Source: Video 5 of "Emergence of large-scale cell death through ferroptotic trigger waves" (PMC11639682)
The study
The authors treat human retinal pigment epithelial cells (RPE-1) with erastin, which blocks cystine uptake, start death locally with blue light, and film how death is distributed in space and time.

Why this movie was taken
It tests whether direct cell–cell contact matters. After death had been started, cell-free gaps were scratched with needles of different tip sizes. The region where death was started is on the left, the other region on the right. Four strips are stacked, labelled with gap widths of 35, 118, 156 and 224 µm from top to bottom; dashed lines mark the gap edges. Yellow: CellROX, a general dye for reactive oxygen species (ROS); in related figures the display shows the increase between consecutive images, which may apply here. Cyan to white: nuclear dye, brighter when a cell dies. The clock is in hours (6h in the last frame); its zero point and the frame interval are not stated. A title card comes first. Scale bar 150 µm.

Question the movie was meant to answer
What happens to ROS and cell death on each side of the gap over time, and does this differ with gap width?

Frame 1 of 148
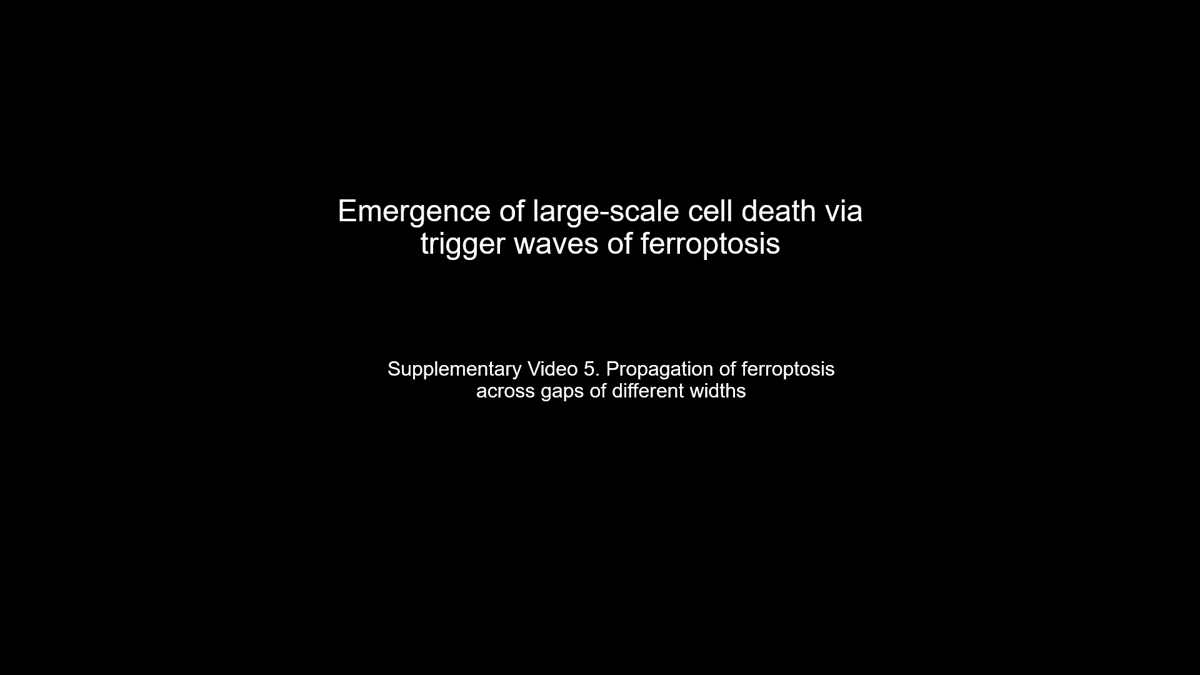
RPE-1 cells grow as a flat epithelial sheet and keep their membrane lipids from oxidising by importing cystine through system xc⁻, reducing it to cysteine and building glutathione, which GPX4 uses to detoxify lipid peroxides. Erastin blocks that import, so glutathione runs down while labile iron keeps turning peroxides into radicals that attack neighbouring lipids. Cells in this state are primed: blue light can probably push a local group past the point where peroxidation feeds itself and the plasma membrane fails.

The experiment asks how death then reaches cells that were never illuminated. If it needs membrane contact, even the 35 µm scratch should stop it; if dying cells release something that diffuses, narrow gaps should be crossed and wide ones might not, because the signal is diluted with distance. CellROX should report rising ROS before or around death, and the nuclear dye should mark death itself. CellROX is not specific for lipid peroxides, and scratching may itself injure cells at the edges.

No cells are shown yet, so their starting state cannot be judged. The title card names "trigger waves" and propagation across gaps, which is the authors' conclusion; the four strips still have to show it.

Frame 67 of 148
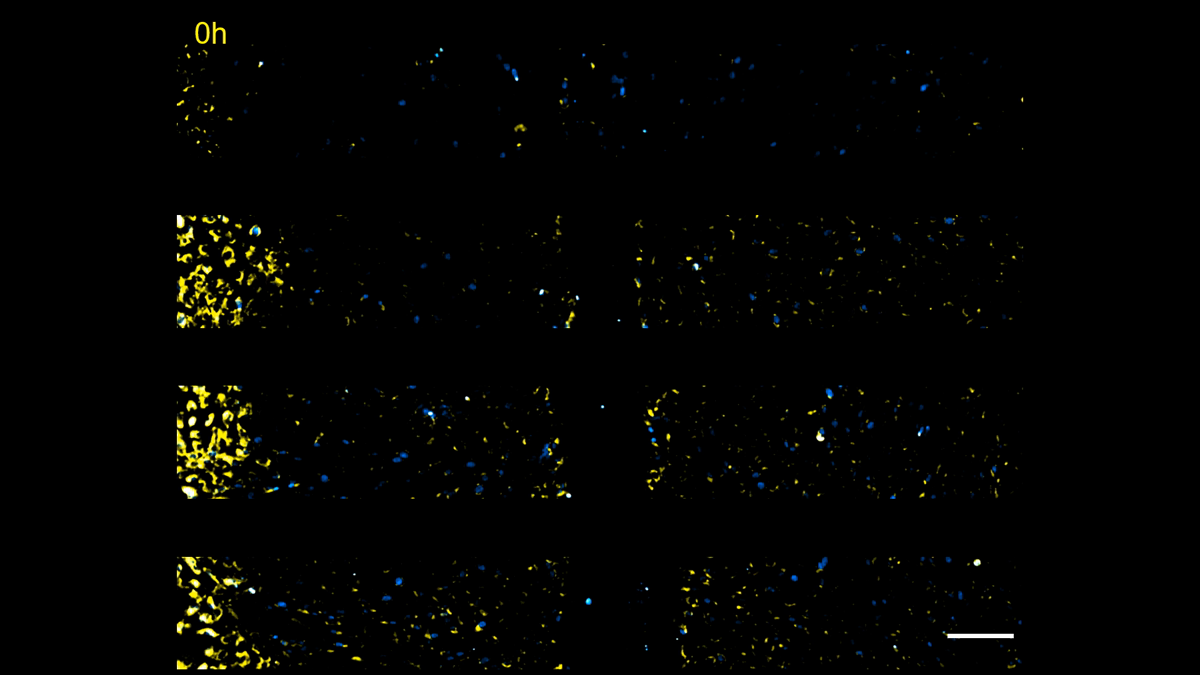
At the clock's zero, the cells nearest the initiation side are already in oxidative stress, while the rest of the sheet on that side is still mostly quiet. CellROX signal is dense in these cells in the three wider-gap strips and stops fairly abruptly, about 670–720 µm short of the gap. The 35 µm strip has only sparse signal there, so it may be at an earlier stage or less strongly started.

Most CellROX-bright cells lack a bright nucleus, and only a few are white. This fits ROS rising before the membrane fails, though one time point cannot prove the order. The sharp boundary suggests that cells switch between low and high ROS states, but it could also trace the edge of the illuminated area; only later movement can tell.

Beyond the three wider gaps, cells show scattered CellROX flecks and isolated bright nuclei, probably background stress and death; the 35 µm strip has almost no such flecks, so the strips do not start from one baseline. Flecks are densest along the far cut edge at 156 and 224 µm, which may reflect scratch injury. No organised ROS band has reached any gap.

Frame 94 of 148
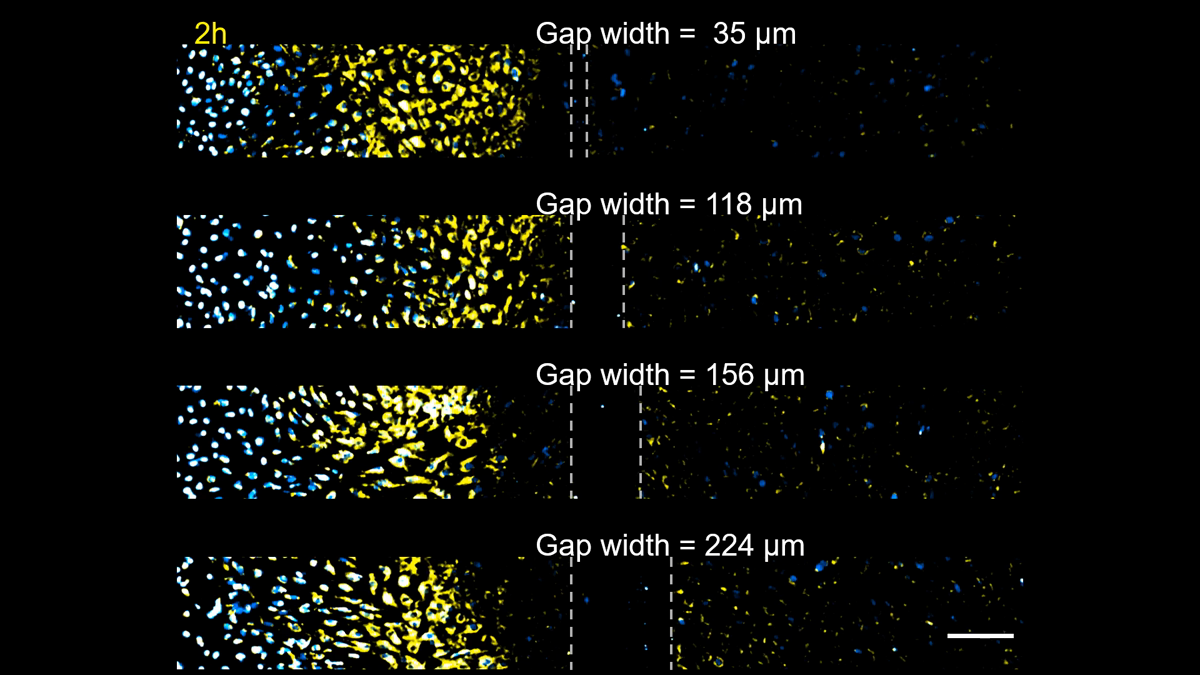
Oxidative stress is now spreading through cells on the initiation side as a travelling front, with death following behind. Over two hours the CellROX front has averaged roughly 260–300 µm per hour in the three wider-gap strips, and it ran at about 360 µm per hour in the 35 µm strip during the second hour. The band looks about as dense near the gaps as where it began. A signal simply diffusing from the first dying cells should slow and fade, so each newly oxidised cell probably regenerates it, for example through iron-driven peroxidation feeding back on ROS. The movement also makes the illumination edge an unlikely explanation for the earlier boundary.

In the zones that were CellROX-bright at 0h, almost no nuclei were bright then, about a third were by 1h and nearly all are now, with CellROX gone, supporting ROS before death by one to two hours. Dying cells may lose the dye, or the display may show only increases.

The 35 µm strip has caught up, so its start was late rather than weak. The 35 and 118 µm fronts are within about 100 µm of their cut edges; the other two are 170–190 µm short. Cells beyond all four gaps show only background, so crossing is still untested.

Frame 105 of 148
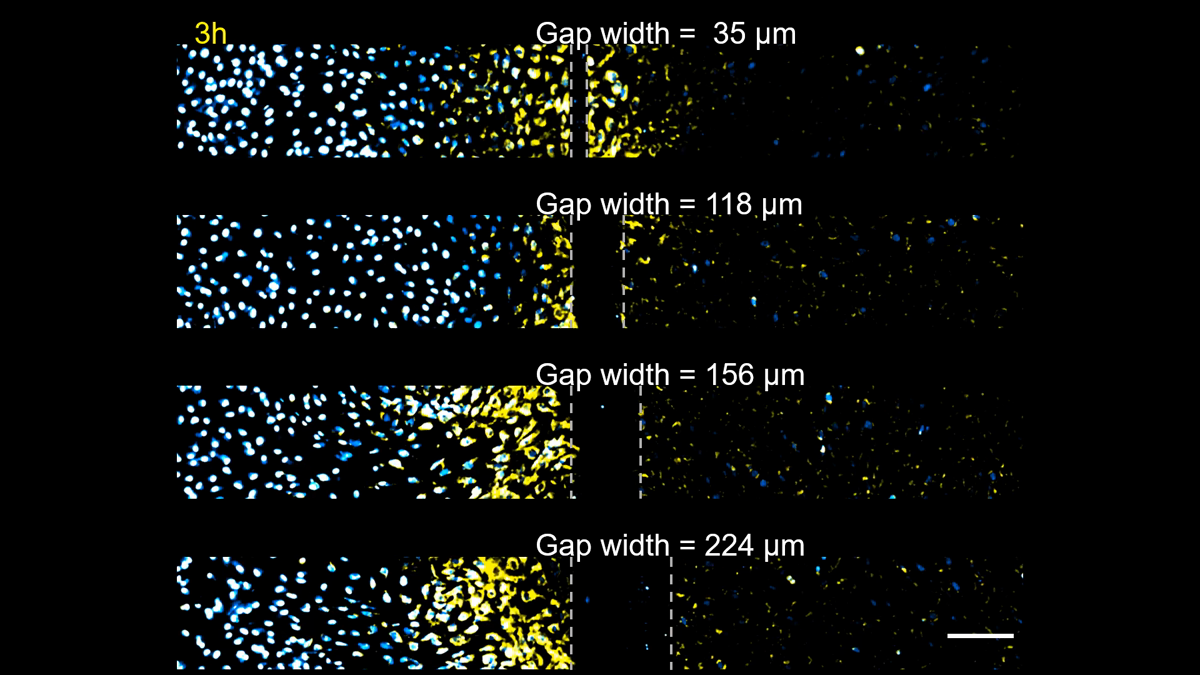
Oxidative stress has crossed the 35 µm gap, so the far cells apparently do not need unbroken contact with the dying sheet. At 2h those cells were quiet; now CellROX is dense along their cut edge and thins over the next 100–200 µm, as expected if the nearest cells respond first. The timing argues against scratch injury, though thin protrusions could still bridge so narrow a space. A diffusible signal from oxidising or dying cells is the likelier carrier.

At 118 µm, new CellROX signal appears in a sparser edge band while the near-side front sits at the opposite edge, suggesting that crossing has begun. The 156 and 224 µm fronts have only just reached their gaps, and cells beyond remain at background, so failure cannot yet be called.

On the initiation side, bright nuclei now fill most areas CellROX has left, again placing death behind ROS. Across the 35 µm gap, only a few nuclei are bright, so widespread death has not followed there yet.

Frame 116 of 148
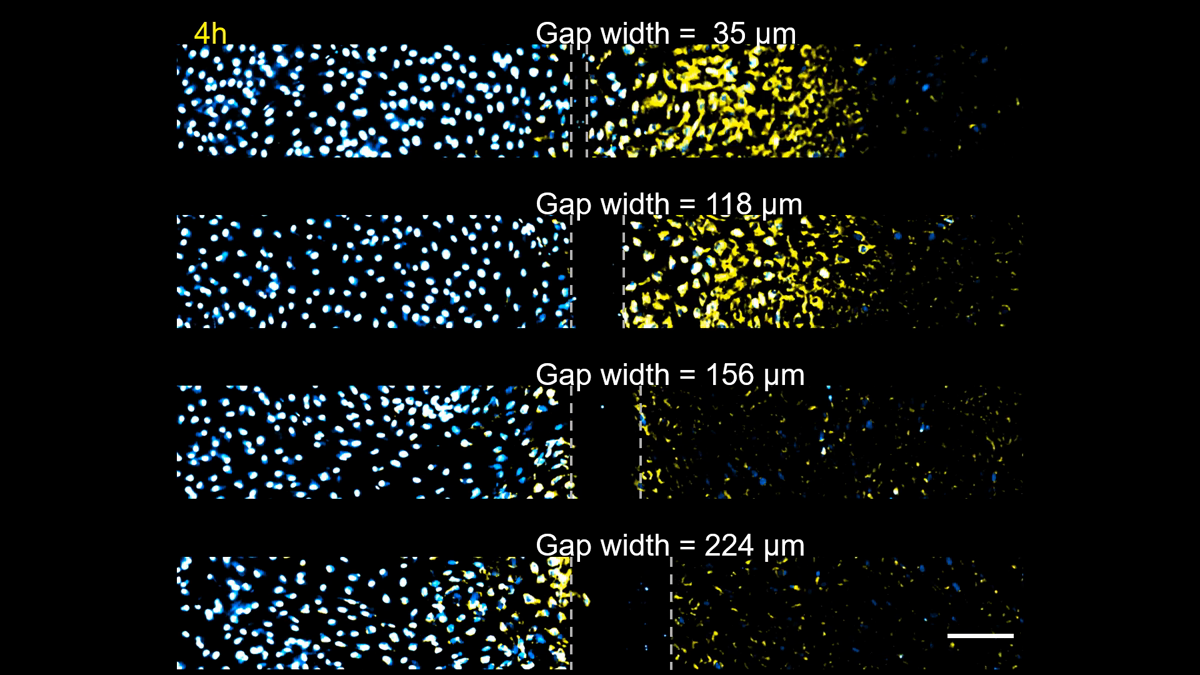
Ferroptotic stress has re-established itself as a full wave in the sheets beyond the 35 and 118 µm gaps. In one hour their CellROX fronts have moved roughly 450–520 µm, to about 520–620 µm past the cut edge, faster than on the initiation side. Counted over two hours and across the gap, both fronts average about 350 µm per hour, so any hesitation at the gap has been made up; far cells may have been partly loaded by the signal before they fired. A signal that merely leaked across should weaken with distance, but the band stays dense, so the far cells probably amplify it themselves. Cell protrusions are unlikely to span 118 µm, which strengthens the case for a diffusible carrier.

Bright nuclei now fill the far cut-edge zones, so death follows ROS there too. The 35 µm edge has already lost most CellROX.

At 156 µm, the initiation-side cells are nearly all dead and CellROX-dark up to the gap. CellROX in the first 50 µm of far cells has about doubled, to the level the 118 µm edge showed an hour ago, so this may be a weak or delayed response. At 224 µm, ROS persists at the near edge in cells whose nuclei are already bright, and an isolated cell about 40 µm into the gap has turned CellROX-bright, but no front has formed beyond; failure at either width remains unproven.

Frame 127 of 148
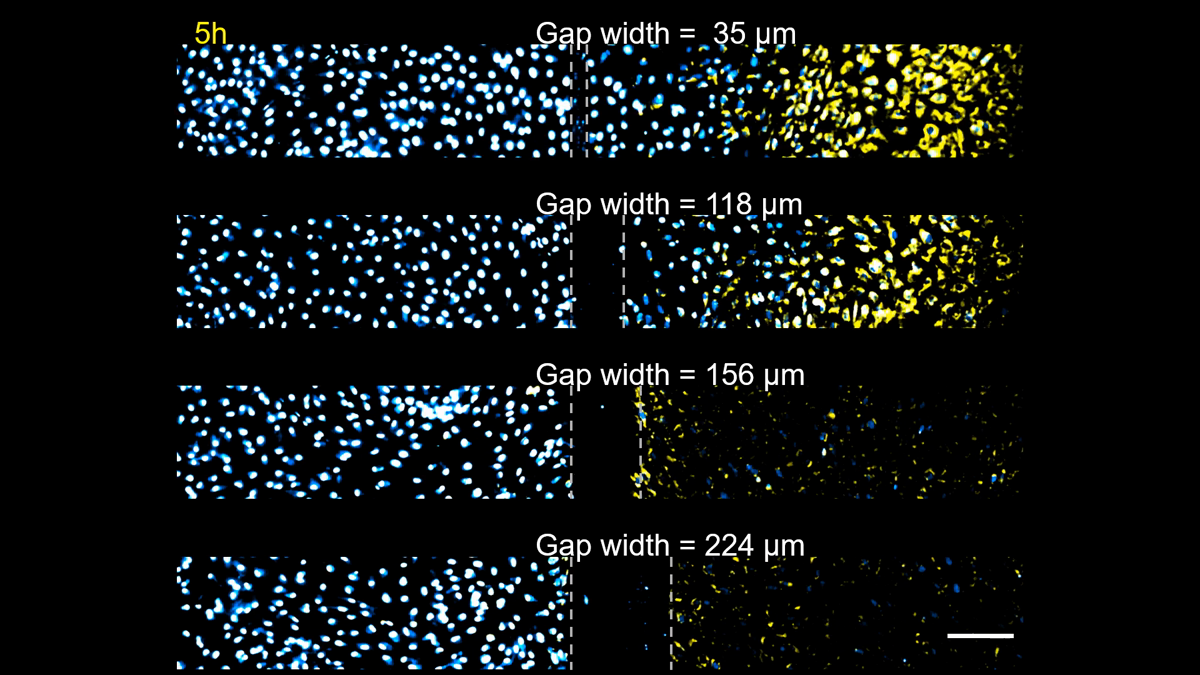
Beyond the 35 and 118 µm gaps, the ferroptotic wave keeps sustaining itself. Over this hour the CellROX front advanced at least 370 µm in the 35 µm strip, reaching the end of the field, and roughly 290 µm in the 118 µm strip. The rear cleared at a similar pace, about 325–370 µm, leaving bright nuclei. The band therefore stays several hundred micrometres wide, suggesting each cell passes through a transient high-ROS phase of an hour or more before dying, with little loss of strength since crossing.

The wider gaps now look like barriers. On their initiation sides, nearly all nuclei are bright and CellROX is gone, so the source is probably fading. At 156 µm, CellROX has grown slightly denser in far cells at the cut edge but stays within a strip under about 100 µm, with no wave two hours after the front arrived; some of these cells reach about 20 µm past the marked edge into the gap, so they are still spreading or migrating. They may receive a signal below the amplification threshold. Scratch injury alone fits less well, because the edge flecks present at 0h had faded before this rise, which began only after the near-side front arrived. At 224 µm, far cells remain close to background. A late start at 156 µm is still possible.

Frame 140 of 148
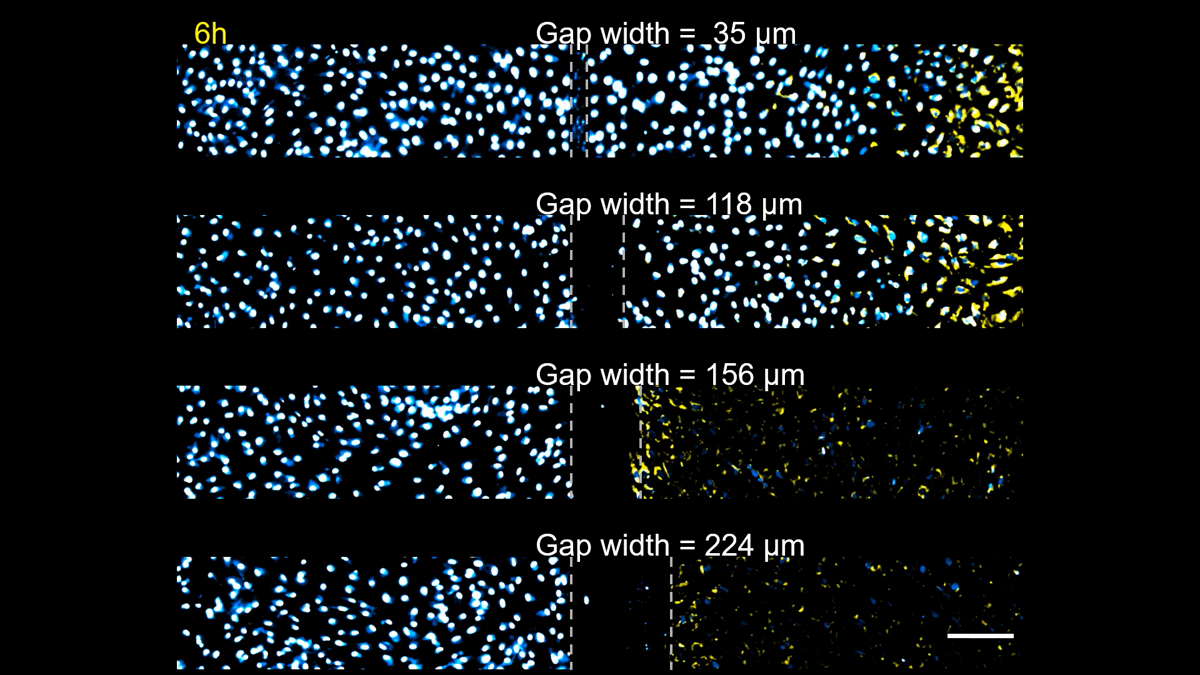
Beyond the 35 and 118 µm gaps, the ferroptotic wave is finishing its run, and death now fills most of both far sheets. The rear of the CellROX band moved on another 330–390 µm in the hour, similar to earlier front speeds, leaving almost uniformly bright nuclei. Most cells still CellROX-bright at the far end already have bright nuclei, so the high-ROS phase probably overlaps the start of membrane failure.

At 156 µm, far cells show somewhat more CellROX within about 100 µm of the edge, plus more scattered flecks deeper in, but no dense band and no spreading death three hours after the front arrived: fewer than ten nuclei are bright in the whole far sheet, against well over a hundred beyond 118 µm. At 118 µm a full wave formed within about an hour of the first edge signal. The edge cells are therefore probably stressed below threshold, most likely by a diluted signal, perhaps with prolonged erastin; a slow late start is not excluded. They have crept about 20 µm into the gap, and even this narrowing has not let the wave through. At 224 µm, cells stay near background. These single strips place the crossing limit between 118 and 156 µm, favouring a short-range diffusible carrier, still unidentified here.

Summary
Erastin blocks cystine uptake, depriving RPE-1 cells of the precursor for the glutathione that GPX4 uses to detoxify lipid peroxides. Such primed cells probably amplify oxidative stress and pass it to their neighbours. At 0h, cells near the initiation side were CellROX-bright in the three wider-gap strips, and the 35 µm strip started later. By 2h a dense ROS band was advancing in all strips at roughly 260–360 µm per hour without obvious weakening, and cells gained bright nuclei one to two hours after turning CellROX-bright. At 3h, cells just beyond the 35 µm gap were strongly CellROX-positive, and sparser signal appeared beyond 118 µm. Full waves ran through both far sheets by 4h, and death filled most of them by 6h. The initiation sides at 156 and 224 µm were almost entirely dead by 5h, yet their far sheets had only a handful of bright nuclei at 6h. This fits a short-range diffusible signal that is re-amplified by each cell reaching threshold.

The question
On the initiation side, ROS rises and death follows up to the cut edge in all four strips. Beyond the gap, the outcome depends on width. At 35 and 118 µm a complete wave re-forms (frames 105, 116, 127, 140). At 156 µm CellROX rises mainly in edge cells, about threefold in the first 50 µm, without spreading death; at 224 µm cells stay near background (frames 116, 127, 140).

The movie therefore answers what happens clearly for these strips, and continuous cell contact appears unnecessary in erastin-primed cells. In unprimed neighbours, by contrast, ferroptosis started by degrading GPX4 spreads only through close membrane contact (PMC11947162). The general rule is answered only partly: one strip per width brackets the limit between 118 and 156 µm without replicates, late crossing is not excluded, the strips start from different CellROX baselines, and the carrier is not identified.

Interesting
First, the 118 µm front was nearly at its cut edge at 2h, far cells showed only sparse ROS at 3h, yet by 4h the front was over 500 µm beyond. Across the gap it averaged about 350 µm per hour, no slower than the roughly 280 µm per hour of an intact sheet in the same study's ungapped movie. The pause was therefore transient, and the far cells may have been loaded towards threshold before firing together (low to moderate confidence). Finer sampling, with medium flow or added lipid-radical scavengers in the gap, could test this.

Second, the 156 µm far edge at 4h carried about as much CellROX as the 118 µm edge had at 3h, but did not ignite. At 118 µm the facing cells were still CellROX-bright at that stage; at 156 µm they were already dead and dark. Crossing could thus depend on source duration as well as distance, although at 224 µm a source lasting to 4h still failed (low confidence). ROS reaching further than death has been noted for these waves (PMC13440254). Varying the number of source cells across a fixed 156 µm gap would test this.

Third, CellROX-positive cells at the far 156 µm edge extend about 20 µm into the gap by 5–6h, and one dim edge nucleus shifts about 25 µm that way over the movie. They appear to be migrating under sublethal stress, narrowing the gap (moderate confidence for movement, low for cause). Their ROS rose only after the wave reached the opposite edge, which favours a signal from dying cells over scratch injury. Membrane-labelled tracking, longer filming and no-initiation scratch controls, with or without ferrostatin-1, would separate the two.

